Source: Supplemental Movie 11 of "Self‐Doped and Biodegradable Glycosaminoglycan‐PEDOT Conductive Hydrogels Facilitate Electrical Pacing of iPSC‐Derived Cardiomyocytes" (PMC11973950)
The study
The authors make injectable hydrogels from sulfated sugar polymers (such as heparin) carrying side chains of the conductive polymer PEDOT, and test their electrical properties and how human iPSC-derived cardiomyocytes behave on them with and without electrical stimulation.

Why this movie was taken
It is one of a set comparing hydrogels, electrode layouts, and stimulated versus unstimulated recordings. Here a monolayer of cardiomyocytes from the GCaMP-WTC-11 line (green, brighter when calcium rises) sits on an acid-treated, then neutralised heparin-PEDOT hydrogel (HepK-PEDOT ION). Vertical layout: one platinum electrode in the gel, the other in the fluid above the cells. Listed stimulation: 20 ms pulses, 2 V, 1 Hz. Widefield fluorescence, 37 °C, single panel. The methods state 60 s recordings; the frame interval and scale are not given. The file has 596 frames.

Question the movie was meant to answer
How does calcium fluorescence in the cell layer behave over time during electrical stimulation, and is it the same across the field?

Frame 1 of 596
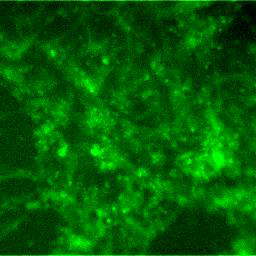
Human iPSC-derived cardiomyocytes lie here as a sheet on a heparin-PEDOT hydrogel, each expressing GCaMP, which brightens as cytosolic calcium binds it. In cardiomyocytes generally, depolarisation opens L-type calcium channels, the entering calcium triggers further release from the sarcoplasmic reticulum through ryanodine receptors, and the myofilaments contract. SERCA and the sodium-calcium exchanger then clear the calcium, more slowly in immature iPSC-derived cells than in adult ones. Gap junctions pass the depolarisation onward, so a well-coupled sheet should flash almost together. The listed 1 Hz pulses, delivered between an electrode in the gel and one in the fluid above, test whether the cells follow that pace and whether all regions do so.

The layer is uneven at the start: dense clumps and a few compact, rounded cells carry strong GCaMP signal, thin strands of cells or processes link some clusters, and several gaps have almost none, so they probably hold few or no expressing cells. Brightness here mixes calcium with reporter level, cell thickness and out-of-focus light, so the brightest clump need not have the highest calcium. The rounded cells could be calcium-loaded, stressed or simply thicker. One frame cannot separate rest from mid-transient; only changes within the same cells can.

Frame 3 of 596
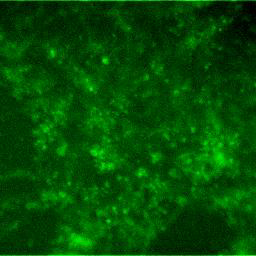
The sheet is coming down from a calcium transient, so the first frame caught the cells with raised calcium rather than at rest. GCaMP signal falls in two successive steps across nearly the whole layer, including the large clump, the band beside the lower gap and the thin strands. The near-empty gaps barely change, which argues against a simple drop in illumination. SERCA and the sodium-calcium exchanger are probably clearing calcium, with the fall smoothed by GCaMP's own slow release of calcium. If the file spans 60 s, this takes a few tenths of a second, plausible for iPSC-derived cardiomyocytes.

The fall is uneven. Two rounded cells near the middle of the sheet dim with their neighbours, so they seem to share the transient, but another compact cell and a bright cluster at the sheet's lower edge hold most of their signal. Those may be uncoupled, calcium-loaded or simply rich in reporter. The rise was not captured, so one decay cannot show whether a pulse triggered it.

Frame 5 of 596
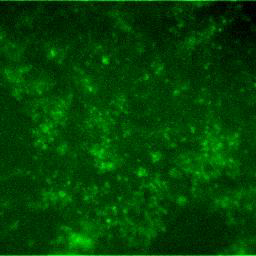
The cardiomyocytes are still clearing calcium, and the fall is slowing as they approach rest. The large clump loses its brightest core mostly in the first step and less in the second, as expected when SERCA and the sodium-calcium exchanger have progressively less calcium to remove. The band beside the lower gap and the thin strands fade too. If the file spans 60 s, the decline has now lasted about 0.4 s, which still leaves time to recover before a 1 Hz beat.

The core of the large clump was therefore bright partly because of its transient, not just cell thickness or reporter level. In contrast, the compact cells between the clump and the middle of the sheet, the clusters on the opposite side and the lower-edge cluster change little. They may have already reached their resting level, or may hold a steady signal from reporter or retained calcium. The next upstroke should help separate these, since resting, coupled cells should brighten again.

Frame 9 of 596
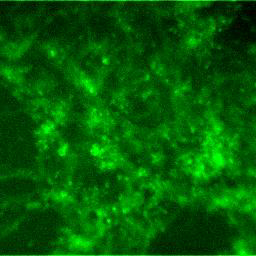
The cardiomyocytes reach rest and then fire a new calcium transient. After staying low and nearly flat, GCaMP signal jumps between one frame and the next, then climbs again more modestly, so the peak may not have been reached. This fast rise after a slower decline fits L-type channel entry amplified by ryanodine-receptor release. The large clump, the band beside the lower gap, the strands and the clusters on the opposite side begin rising in the same frame, so the sheet is probably coupled, or excited at many sites by the pulse. One opposite cluster, at the edge of the sheet, is furthest along on the first bright frame. A wave crossing within one frame would look much the same.

The clusters on the opposite side had therefore been resting. In contrast, the isolated compact cell above the middle rises only as much as its surroundings do, so its own signal is probably steady, with its neighbours' light added. The compact cells beside the clump and the lower-edge cluster also change little for their brightness. The dark lower gap argues against a lamp change. Every frame is a separate image, about 0.1 s apart if the file spans 60 s. With no pulse marker, this beat could be paced or spontaneous.

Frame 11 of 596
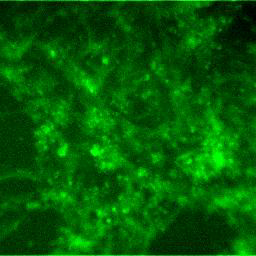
The cardiomyocytes have passed the peak of this beat and are beginning to clear calcium again. GCaMP signal changes little at first, peaking across most of the sheet in the frame between the two views, then starts to fall, so the peak that the last note left open was only just ahead. The brief plateau fits release balancing removal, with SERCA and the sodium-calcium exchanger then gaining the upper hand, though the indicator's own lag also rounds off the top.

Recovery is uneven. An edge cluster on the side away from the large clump has already lost about two fifths of its transient, while the band beside the lower gap and the two rounded cells near the middle still hold about nine tenths of theirs. The rounded cells therefore stay in step with most of the sheet; it is the edge cluster next to them that clears early. The large clump dims around its margins while its core stays bright, but the core is close to the brightest level the recording can show, so a flat top there need not mean slower calcium removal. A shared beginning with an uneven decline would fit a coupled sheet whose cells differ in calcium handling, but one beat cannot establish that.

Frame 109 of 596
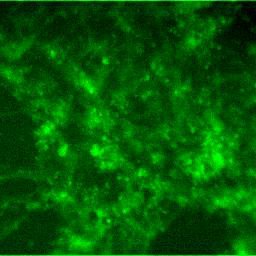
The cardiomyocytes are still beating as one sheet after ten cycles, with no beat skipped and no loss of transient size or of recovery at rest. In this beat, GCaMP signal stays high briefly, falls steeply, rests low, then rises over about two frames in the large clump, the band beside the lower gap and the opposite clusters together. One cycle takes 10.0 frames, roughly 1 s if the file spans 60 s, and the transient lasts a little under half of that at half height. That fits the listed pacing, but without a pulse marker a spontaneous rhythm near 1 Hz remains possible. Resting and peak signal both drift down by a few percent. The cell-free gaps fade too, so this is at least partly background or bleaching rather than falling calcium.

The clump's core sinks close to its surroundings, so its calcium does clear each beat. The two rounded cells near the middle dim and recover with the rest of the sheet. The isolated compact cell cycles no more than the haze around it, and the lower-edge cluster stays fairly bright at rest, probably from dense reporter or retained calcium. One compact cell beside the clump is less regular: around frames 33-37 it stays raised while the sheet rests, so it probably handles calcium partly on its own.

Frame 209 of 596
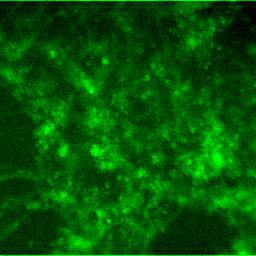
The cardiomyocytes keep the same beat through ten more cycles, with no visible fatigue, calcium build-up or dropout. GCaMP signal stays high for roughly three frames, falls mostly within two, rests low, then rebuilds over about two. The clump, the band beside the lower gap and the opposite clusters swing through the same range as before, on a background that is fading slowly in the gaps as well, so stores are probably refilling as fast as they empty.

The upstroke returns at the same point in the ten-frame cycle as at frames 9 and 109, with no beat skipped over twenty beats. The authors' unstimulated recording shows the same cells beating only about every 2.4-2.7 s, with occasional longer pauses and broader transients. The fast, even rhythm here is therefore unlikely to be intrinsic, and pacing is the likelier cause, though no marker shows the pulses themselves.

The spatial differences persist too: the edge cluster on the opposite side clears early, the clump core stays high slightly longer than its surroundings, and the isolated compact cell barely cycles. These look like stable differences in coupling, calcium handling or reporter level rather than chance variation between beats.

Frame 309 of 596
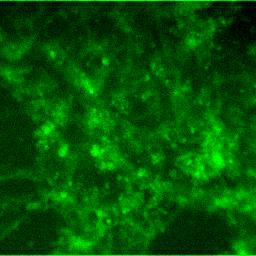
The cardiomyocytes continue the same beat through ten more cycles, with no fatigue, calcium build-up or lost region. The size of each GCaMP transient is unchanged and the signal still falls to a low rest, so SERCA and the sodium-calcium exchanger are probably keeping pace with calcium entry and release. A slight dimming and recovery of the whole field before frame 309 includes the cell-free gaps, so it is not a calcium change. The rise again falls at the same point in the ten-frame cycle after thirty beats, which fits pacing.

This upstroke also shows how small the regional delays are. The band beside the lower gap, the clump core and the two rounded cells all reach more than nine tenths of full signal in this frame and peak together in the next. The edge cluster on the opposite side is already at its maximum and starts to fall first, leading by a few hundredths of a second on the rise and nearly 0.1 s on the fall. The core's long flat top is partly the ceiling of the recording. A small cluster at the far edge varies in size from beat to beat, unusually large around frame 270, so individual cells differ even under one shared rhythm. The isolated compact cell still barely cycles and the lower-edge cluster remains bright at rest.

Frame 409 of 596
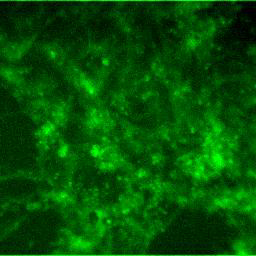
The cardiomyocytes keep the same rhythm for ten more cycles, but one cell breaks from it. A small cell beside the large clump, nearly silent during the neighbouring beats, starts to brighten as the sheet peaks near frame 370. It reaches more than twice its resting signal by frame 373 while the sheet is relaxing, and clears by about frame 379. Its upstroke trails the sheet's by about 0.35 s and it stays above half height for about 0.6 s, longer than its neighbours. It is probably an excitable but poorly coupled cardiomyocyte, either reached late by a failing local current or releasing calcium on its own. The sheet's next beat arrives on time, so this cell does not drive its neighbours.

Elsewhere calcium handling shows no decline. GCaMP stays high for about three frames, drops to a low rest, then rebuilds over two, with transient size unchanged. Resting and peak levels keep drifting down slightly along with the gaps, so bleaching or a fading background is likely. All beats are present and spaced 10.0 frames apart with almost no scatter, much tighter than the same cells' unstimulated rhythm, so pacing remains the likelier explanation.

No travelling front is resolved, and the clump core and the band reach their peak nearly together.

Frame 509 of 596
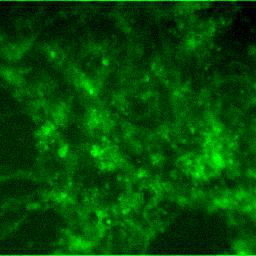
The cardiomyocytes keep their shared beat through ten more cycles, with transients of unchanged size and a low rest between them, so calcium stores still seem to refill fully. No beat is missed, and the current upstroke sits at the same point in the ten-frame cycle after fifty beats, which again favours pacing without proving it.

This beat argues against a simple front spreading over the sheet. Most of the distant opposite clusters, the two rounded cells and the band beside the lower gap rise and dim within a few hundredths of a second of one another. Only the edge cluster on the opposite side is clearly ahead, clearing nearly 0.1 s before the rest. The clump core stays high slightly longer, partly because its brightest part sits at the recording's ceiling; its unclipped surroundings lag the band only slightly. The early clearing at the edge is therefore probably local: shorter action potentials, faster calcium removal or movement of that cluster.

The isolated compact cell stays nearly steady among cycling neighbours; it could be uncoupled, damaged, a non-myocyte or reporter-rich debris. One compact cell beside the clump instead gives a clear, larger transient with the sheet's beat near frame 440, so at least that one is probably alive and excitable.

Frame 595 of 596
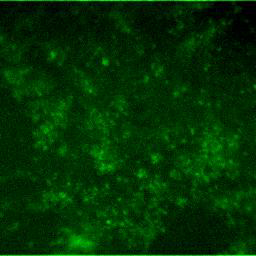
The cardiomyocytes finish the recording at rest after one more full transient, still beating as a sheet. GCaMP begins a faint rise, jumps to near-maximum, holds for about three frames and falls steeply. The upstroke comes eight ten-frame cycles after the last one, so rhythm and transient size have held over 59 upstrokes with none skipped and no rising resting calcium. Transients have shortened slightly, from about 0.47 to 0.42 s at half height, as if calcium release ends or clears a little sooner. Overall brightness has fallen, but the cell-free gaps have faded as well, so this is mostly background or bleaching. The rhythm fits stimulation at the listed 1 Hz and is far faster and steadier than these cells' unstimulated beat, although only a pulse marker could prove capture beat by beat.

The field shares timing more than it shares signal. Thin strands and the two rounded cells almost vanish at rest, showing that most of their peak signal is beat-linked calcium. The edge cluster opposite the clump again clears first, while the isolated compact cell and lower-edge cluster stay bright. Persistent small puncta could be reporter aggregates or autofluorescence, so resting brightness need not mean retained calcium. Coupling and field excitation at many sites remain unseparated.

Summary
Human iPSC-derived cardiomyocytes on the heparin-PEDOT hydrogel cycle calcium together as one sheet. In cardiomyocytes generally, depolarisation opens L-type channels, ryanodine receptors amplify the entry, and SERCA and the sodium-calcium exchanger clear it (PMC7434870); GCaMP reports only the resulting calcium rise and fall.

The recording opens on a falling transient (frames 1-5), rest follows, and a new upstroke arrives by frame 9. In all, 59 upstrokes follow one another every 10.0 frames, with a scatter of about a twentieth of a frame and none skipped. Every frame is a separate image, so one cycle is close to 1 s if the file spans 60 s. Transient size is constant across the sheet and signal returns to a low rest each time, including frame 595, so clearance and probably store refilling keep pace. Overall brightness fades, but so do the cell-free gaps. Most regions rise within a few hundredths of a second of one another. One edge cluster clears early, and a few compact cells barely follow the beat.

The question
GCaMP rises and falls at about 1 Hz for the whole recording, and most regions share the beat: frames 9, 109 and 409 catch the same high-calcium phase, and frame 595 shows rest. The field is not uniform in amplitude or resting brightness, and thickness, focus and reporter level contribute to both.

This movie alone cannot show that stimulation caused the beat, because it has no pulse marker, unstimulated period or rate change. The authors' matching unstimulated recording shows the same cells, recognisable by their resting pattern. There they beat mostly every 2.4-2.7 s, with two longer pauses and transients of about 0.66 s at half height, against 0.42-0.47 s here. Another stimulated gel in the set also beats every 10.0 frames, and drops to every 20 when it skips alternate beats. Capture at 1 Hz is therefore very likely, assuming the captions are right and the frame rates equal.

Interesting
1. A small cell beside the clump fires once out of step (frames 370-379), about 0.35 s behind the sheet, without disturbing the next beat. It is probably an excitable but poorly coupled cell, with delayed conduction or its own calcium release as alternatives. I am confident in the event, not its cause. A compact cell nearby also gives irregular transients (about frames 33-40 and 440). Voltage imaging and connexin-43 staining would help.

2. The edge cluster opposite the clump rises slightly before the sheet and clears nearly 0.1 s earlier. Shorter action potentials, faster removal or movement could explain it. The clump core's apparent lag is much smaller, and is exaggerated because its peak reaches the recording's ceiling. In another iPSC-cardiomyocyte layer, conduction at about 10 cm/s crossed 1.4 mm in some 20 ms (PMC5575076), so a wave could hide between these frames. Faster, unclipped imaging with a gap-junction blocker would test this.

3. Transients shorten by about a tenth during the recording while their size holds. Faster pacing shortens field potentials in iPSC-derived cardiomyocytes (PMC5575076), so adaptation to 1 Hz is possible. The unstimulated recording also shortens slightly, though, so warming or light exposure could contribute. Recordings spanning the start of pacing would separate these.

4. The isolated compact cell cycles no more than the haze around it, so its own signal is probably steady. It may be a non-myocyte, a damaged or uncoupled cell, or reporter-rich debris. Troponin and viability staining, plus caffeine, would distinguish these.

